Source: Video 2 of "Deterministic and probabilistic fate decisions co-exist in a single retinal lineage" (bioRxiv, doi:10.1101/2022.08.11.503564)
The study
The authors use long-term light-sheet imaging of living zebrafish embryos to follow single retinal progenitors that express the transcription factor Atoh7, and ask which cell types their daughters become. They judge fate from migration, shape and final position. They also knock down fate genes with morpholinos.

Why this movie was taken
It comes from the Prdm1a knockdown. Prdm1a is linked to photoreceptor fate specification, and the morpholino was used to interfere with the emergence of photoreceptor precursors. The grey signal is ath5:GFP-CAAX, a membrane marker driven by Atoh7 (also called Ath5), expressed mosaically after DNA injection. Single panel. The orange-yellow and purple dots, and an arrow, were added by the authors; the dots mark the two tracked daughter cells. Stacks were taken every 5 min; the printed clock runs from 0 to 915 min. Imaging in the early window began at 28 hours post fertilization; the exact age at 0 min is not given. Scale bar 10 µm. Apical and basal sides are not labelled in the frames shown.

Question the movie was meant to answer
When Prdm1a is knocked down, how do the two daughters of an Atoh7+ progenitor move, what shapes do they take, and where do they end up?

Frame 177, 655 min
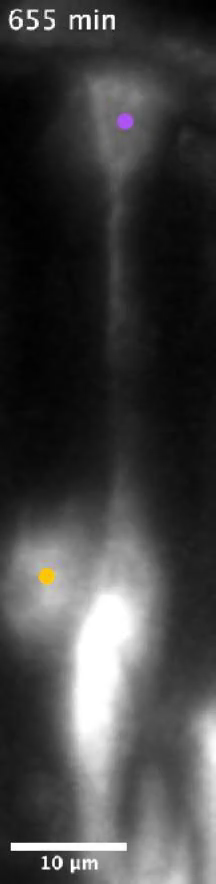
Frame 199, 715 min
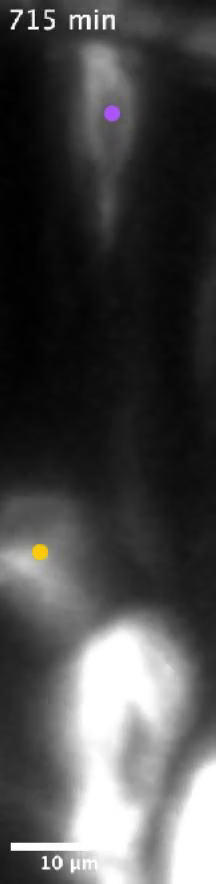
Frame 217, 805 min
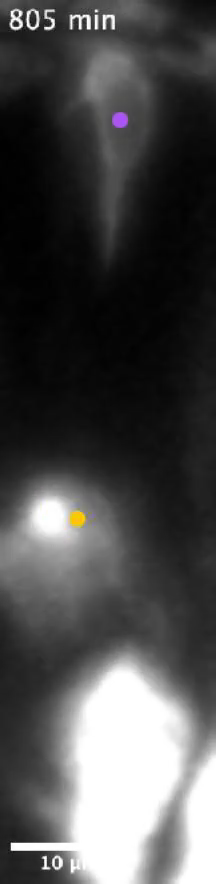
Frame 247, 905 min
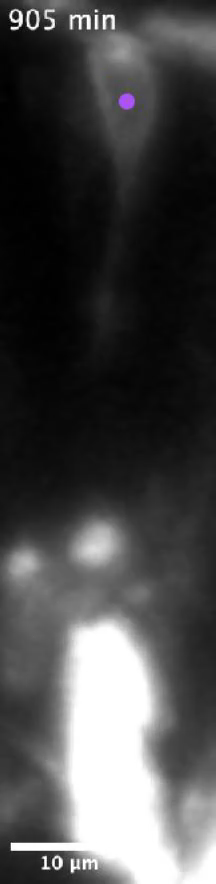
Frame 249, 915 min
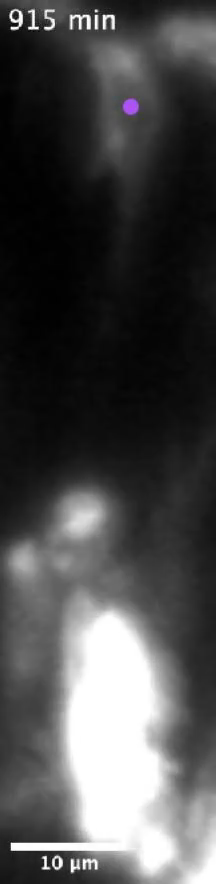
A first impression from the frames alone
An apically docked daughter repeatedly grows and withdraws a long basal process without settling. Seen: after the neighbour's strand leaves, the purple-marked soma stays apical. Its basal process reaches about 16-19 µm around 700-710 min, about 9 µm by 730 min and about 23 µm at 905 min, and is harder to follow at 915 min. Known: photoreceptor precursors return apically and dock, whereas bipolar cells carry a lasting basal process. Inference: apical docking combined with repeated outgrowth may be a hybrid or unresolved state, in which the position programme runs while the process programme cannot stabilise. If it is reproducible, Prdm1a loss would uncouple where the cell sits from what shape it takes. Tilt out of the imaged plane could account for part of the length changes.

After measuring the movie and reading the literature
Apical daughter cell repeatedly extends a basal process
In the one movie of a zebrafish retina with a photoreceptor-fate gene knocked down, one daughter cell sits where a photoreceptor should but extends and shortens a process towards the inner retina over four hours, which is what the authors themselves reported.

What is missing comes first: this is one cell in one movie, with no 3D stack, no age-matched control, no fate marker on the cell and no mutant. Within those limits, 1 of 1 Prdm1a-depleted daughter docks at the apical surface and then keeps a basal process of changing length.

After an overlying strand detaches at 665-670 min, the cell is almost bare below at 675 min. Measured from the tracking dot, the tip then lies 17-19 µm away at 700-710 min, 9 µm at 725, 10-16 µm until 845, 15-19 µm at 850-880, 11 µm at 890 and 23-25 µm at 905-910. About 5-8 µm of this is cell body, and at several times most of it is a broad taper rather than a thin process. One large withdrawal and one late re-extension are secure; the number of cycles is not, because the count changes with the settings and one trough is a tracer gap. Successive lengths are correlated (0.38-0.55, chance limit about 0.20) and do not follow soma sharpness. That argues against random frame noise but not against slow tilt. Twenty of the frames are held copies.

Traced the same way, the tip exceeds the control maximum in 42 of 49 time points, and 0 of 2 control precursors show a long repeated process. A second measure, counting only thin rows, did not separate the cells. One of the two controls makes a short basal protrusion at 330-345 min. Control footage ends at 345, 490 and 670 min, and the third precursor divides at about 550 min, so none covers 675-915 min. The morphant cell does not divide in view.

The hybrid-state reading is reasonable as a description; the cause and the uncoupling of position from shape are untested. A stalled bipolar-like state is possible: the one bipolar cell in the double morphant stays near its apical sister for hours with a long process. But its soma then moves basally, which the morphant soma has not done by 915 min. Toxicity and normal late protrusion remain open.

The finding is already in the preprint, which reports 17 of 20 divisions giving a cell with 'a dynamic basal process' that 'positioned itself apically', of unknown state after more than 15 h. Fig. 2F shows this very cell, with arrows on the process. Added here are a length trace, a short control protrusion and a note on control timing. The decisive test is 3D tracing with crx and vsx1 reporters in age-matched controls and a prdm1a mutant.

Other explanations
(1) Tilt or partial projection: sole cause about 15%, contributor to single-frame jumps more likely. The sharpness test concerns the soma, not the process, and slow tilt would also give correlated lengths, so it is weakened, not excluded. Methods: 1 µm sections, tracking in maximum-projected sub-stacks; how this video was rendered is not stated. (2) Normal late protrusion of photoreceptor precursors: about 25% for part of the behaviour. For: 1 of 2 traced controls makes a fine basal protrusion at 330-345 min, tip up to 11.2 µm from the dot; controls end at 345, 490 and 670 min. Against: the morphant tip is longer and present for hours. (3) Early bipolar-like cell: about 12%. For: the Video 3 part 2 bipolar cell (1 cell) lies 3-11 µm below its apical sister at 430-730 min with a long process and growth-cone-like tip. Against: its soma moves basally after about 730 min, while the morphant soma has not moved by 915. (4) Morpholino toxicity or poor health: about 15%. Eyes are small, bright fragments appear near the sister's place after about 805 min (supplied frames, not measured); p53 morpholino is among the reagents; no mutant. (5) Remnant of the overlying strand: about 5%; a dark gap separates it at 670-675 min. Rivals overlap and do not sum to one.

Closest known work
The source preprint (10.1101/2022.08.11.503564, opened) is the nearest and reports the same cell, behaviour and reading; left as new are only a length trace, one short control protrusion and the lack of age-matched control footage. PMC5568747: opened by word search only, no match returned, so known from its abstract: in mouse, Blimp1/Prdm1 suppresses bipolar identity in Otx2+ cells; same gene and fate choice, no live cell shape. PMC8356022 (abstract only): mouse photoreceptor nuclei move cyclically; nuclear position, not process outgrowth. PMC9208757 and PMC4529032 (abstracts only): zebrafish inhibitory-neuron migration. PMC2827683 could not be opened. Recalled mouse Blimp1 knockouts and zebrafish photoreceptor-precursor migration studies are leads, not tests.

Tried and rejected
Holds at 705 and 900 min as stable length: copies. Cycle count from the raw trace: 5-16 turning points depending on settings, and a tracer gap at 885 min. Thin-width measure: blur-sensitive and did not separate morphant from control. Lowest-threshold lengths at 665 and 705 min (27-29 µm): trace ran into the strand or background. Dynamics before 675 min: hidden by the strand. Depth of the Video 3 bipolar cell was taken only relative to its sister, because the apical surface was not fitted. A last search was refused for quota.

